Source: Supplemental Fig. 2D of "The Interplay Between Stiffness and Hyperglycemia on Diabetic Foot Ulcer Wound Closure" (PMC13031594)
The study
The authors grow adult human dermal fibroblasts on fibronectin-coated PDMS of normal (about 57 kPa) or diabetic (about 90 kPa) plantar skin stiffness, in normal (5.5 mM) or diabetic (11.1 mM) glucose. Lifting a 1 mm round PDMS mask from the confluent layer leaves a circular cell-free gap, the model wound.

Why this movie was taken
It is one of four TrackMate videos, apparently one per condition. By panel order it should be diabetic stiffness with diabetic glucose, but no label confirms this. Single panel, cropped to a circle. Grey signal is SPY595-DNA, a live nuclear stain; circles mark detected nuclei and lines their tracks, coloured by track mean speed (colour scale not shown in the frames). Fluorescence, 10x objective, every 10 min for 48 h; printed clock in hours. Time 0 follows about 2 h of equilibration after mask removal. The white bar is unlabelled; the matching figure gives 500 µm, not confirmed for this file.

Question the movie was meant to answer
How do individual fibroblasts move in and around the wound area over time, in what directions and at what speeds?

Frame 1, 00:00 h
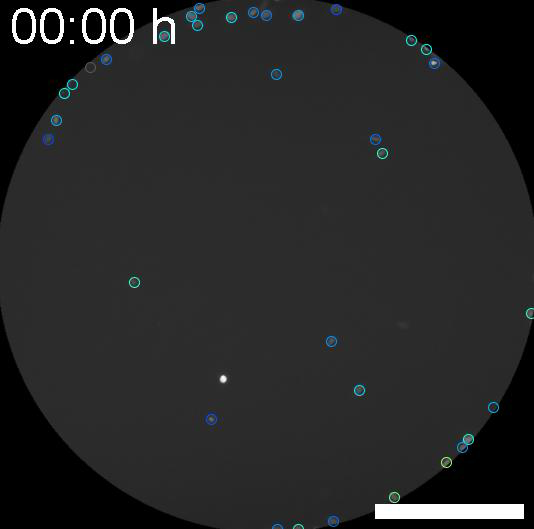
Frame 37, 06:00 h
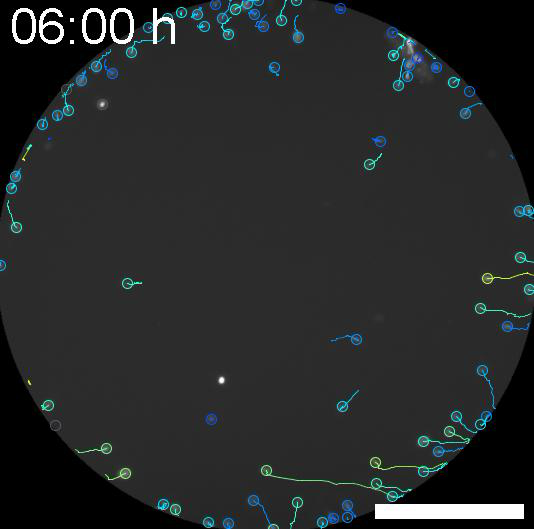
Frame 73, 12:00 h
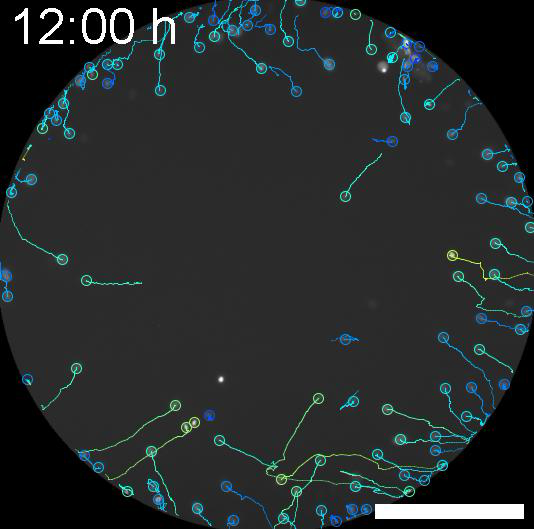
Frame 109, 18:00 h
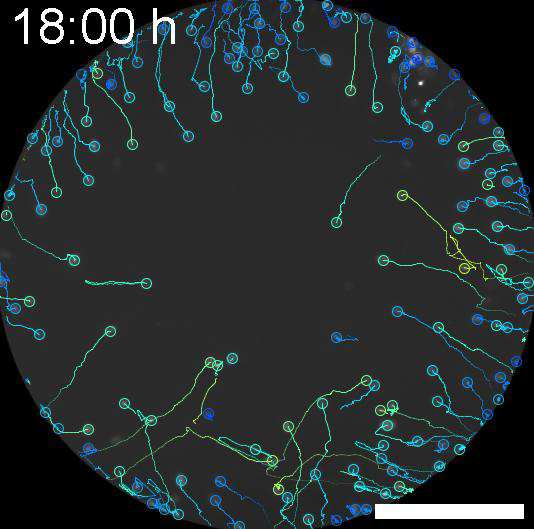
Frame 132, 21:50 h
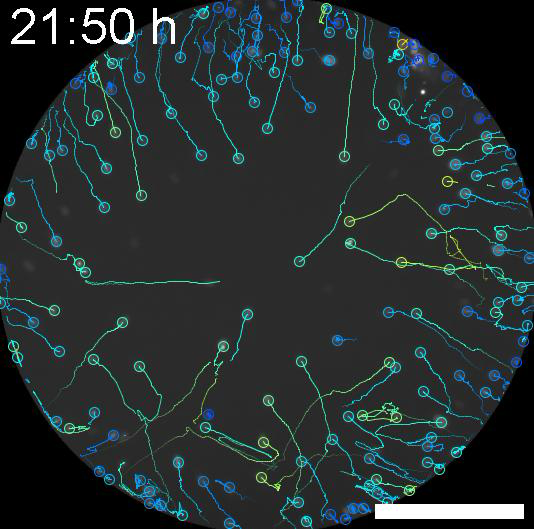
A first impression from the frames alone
Two cells already inside the gap may set the axes that later streams follow. Seen: the left interior cell lays a straight track along the wound's mid-line, and the upper-right interior cell lays a curve down to the centre, mostly before other nuclei arrive. By 26:00-32:00 h the right-hand leaders use the upper-right curve. By 38:20-48:00 h many tracks run along or parallel to both paths. The notes mention individual path reuse, not that founders could template the global pattern. Inference: deposited matrix, local fibronectin remodelling or contact alignment; alternatively, all cells read a pre-existing substrate anisotropy.

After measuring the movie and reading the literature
Early cells' paths: followed, not shown to direct
Later fibroblasts follow, for a stretch, the paths of two cells already inside the model wound (3 tracks each), but 11 of 69 ordinary edge-born leaders have at least as many followers, and wounds lacking such cells also form central migration axes, in 2 of 3 more strongly than here.

The deciding tests, removing interior cells at time 0 or imaging matrix along their paths, cannot be run on this movie, and no other wound opened has such cells. What follows tests the pattern, not the cause.

What is seen. Seven tracked nuclei already sit well inside the gap at time 0; the reader chose two. The upper-right one draws a smooth curve to the centre over 24 h. The left one wanders west, turns at 13 h and runs straight east until 25 h. There the two meet and the left cell turns back up-left beside the other, so its line stops short of the centre. Right-hand leaders do join the upper-right curve: 3 tracks at 24-30 h, same direction (alignment 0.69, polar 0.92). That part of the observation is real.

How special is it? Each founder path gains 3 followers for at least 0.15 radius; the same paths rotated or mirrored about the wound centre gain about 1.5, and 21% of placements do as well or better. Among edge-born leaders, 2 of 17 here and 11 of 69 over four wounds have at least 3. Founders are thus at the top of the ordinary range, not outside it, and were chosen by eye. Three results lean the other way: left-run alignment reached by only 7% of controls, its aligned length per path length of 2.21 against an edge mean of 1.46, and its highest alignment nearest the path, 0.66. Yet alignment is still 0.46-0.50 at 0.08-0.25 radius away, on the inner upper-right arm it is lower on the path than beside it, and the dense late left lane lies 0.07-0.16 radius below the founder line.

Other wounds. Movies 2A, 2B and 2C lack deep interior nuclei at time 0, but all three have a central axis at 40-48 h, each at its own angle: order 0.25, 0.65 and 0.51, against 0.34 here, so stronger in 2 of 3 and weaker in 1. Edge-born paths there are also aligned with above rotated controls in 30 of 32, 8 of 11 and 23 of 32 cases. Founders are therefore not needed for an axis. These wounds differ in condition and are not matched controls.

Best explanation (inference). Fibroblasts align with neighbours, collide and follow whoever is ahead; founders are early members of that crowd. The source paper invokes leader-follower order and collision guidance and plots these tracks, without discussing interior cells in the parts I read. Nearest known is leader-made fibronectin scaffolds in neural crest streams; path memory is known in other cells. New here is only a descriptive case in one wound.

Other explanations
1. Founders template the global axes by matrix or membrane trails (about 5%). FOR: 3 tracks follow the upper-right curve in the same direction; left run in the top 7% for alignment. AGAINST: follower number within control spread for 2 of 2 founders; late left lane offset by 0.07-0.16 R; axes without founders in 3 of 3 wounds. Of the other 5 interior cells, 4 were scored: top -0.05 and south-east -0.25, no better than controls; east 0.73 from 1 track, too few to judge; lower-left 0.59 from 6 tracks (5% of controls as high), which favours reuse, though that cell barely moves (0.16 R). The second upper-right cell was not scored.
2. Local trail following on any earlier path, founder or not (about 20%). FOR: edge seeds above controls in most cases in 4 of 4 wounds; the left founder retraces its own path. AGAINST: alignment stays 0.46-0.50 at 0.08-0.25 R beside the left run, so it is not confined to a trail.
3. Pre-existing substrate anisotropy or scratches (about 5%). FOR: left, second upper-right and east interior cells all move mostly horizontally at first, and the late axis is near horizontal (-9 to 3 degrees). AGAINST: the upper-right, top and south-east cells do not. Axes differ between wounds, but so would scratches, so this does not exclude it; no substrate image of this wound was identified.
4. Overlay artefact: rejected for the tracks, since circles sit on visible nuclei; persistent old lines do exaggerate bundles.

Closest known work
PMC13031594 (opened, source): same wound and tracks; collision guidance and leader-follower order; nothing on interior founders in the parts read.
PMC10198726 (opened, passages): nearest to the proposed mechanism; leader neural crest cells remodel fibronectin into a scaffold for trailing streams. Differs: chick neural crest, largely a model.
PMC8257581 (opened, passages): isolated MDCK cells retrace their own deposited footprints (fibronectin and laminin). Same: retracing, as the left founder does. Differs: epithelial, micropatterns, matrix shown.
PMC10431708 (opened, passages): fibroblast membranous tracks steer cancer cells. Differs: followers are cancer cells, trails imaged.
PMC7552779 (abstract only): corneal fibroblasts make fibronectin tracks in fibrin that other cells use. Differs: 3D fibrin.
Left as new: only the description that 2 stray cells inside one dermal fibroblast wound were each followed by 3 later tracks, without evidence of cause.

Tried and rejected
Early detector versions gave no output or timed out; a grey-core filter failed because lines mask nuclei. I kept ring detection plus linking and dropped tracks moving less than 0.08 R. Some tracks fragment (the left founder splits at 21:40 and was joined by hand), so track counts may exceed cell counts. Density near founder paths is not raised over rotated controls (0.54 against 0.62; 0.51 against 0.64 tracks per point). The first edge-seed run crashed and was repeated. Rotated controls share the same tracks and are not independent: ranks are descriptive, not p values. Movies 2A-C were not checked frame by frame, and late frames of 2B and 2C give many raw detections. One printed label in a check ('mid-R blue') is wrong: its coordinates are the lower-left interior cell.

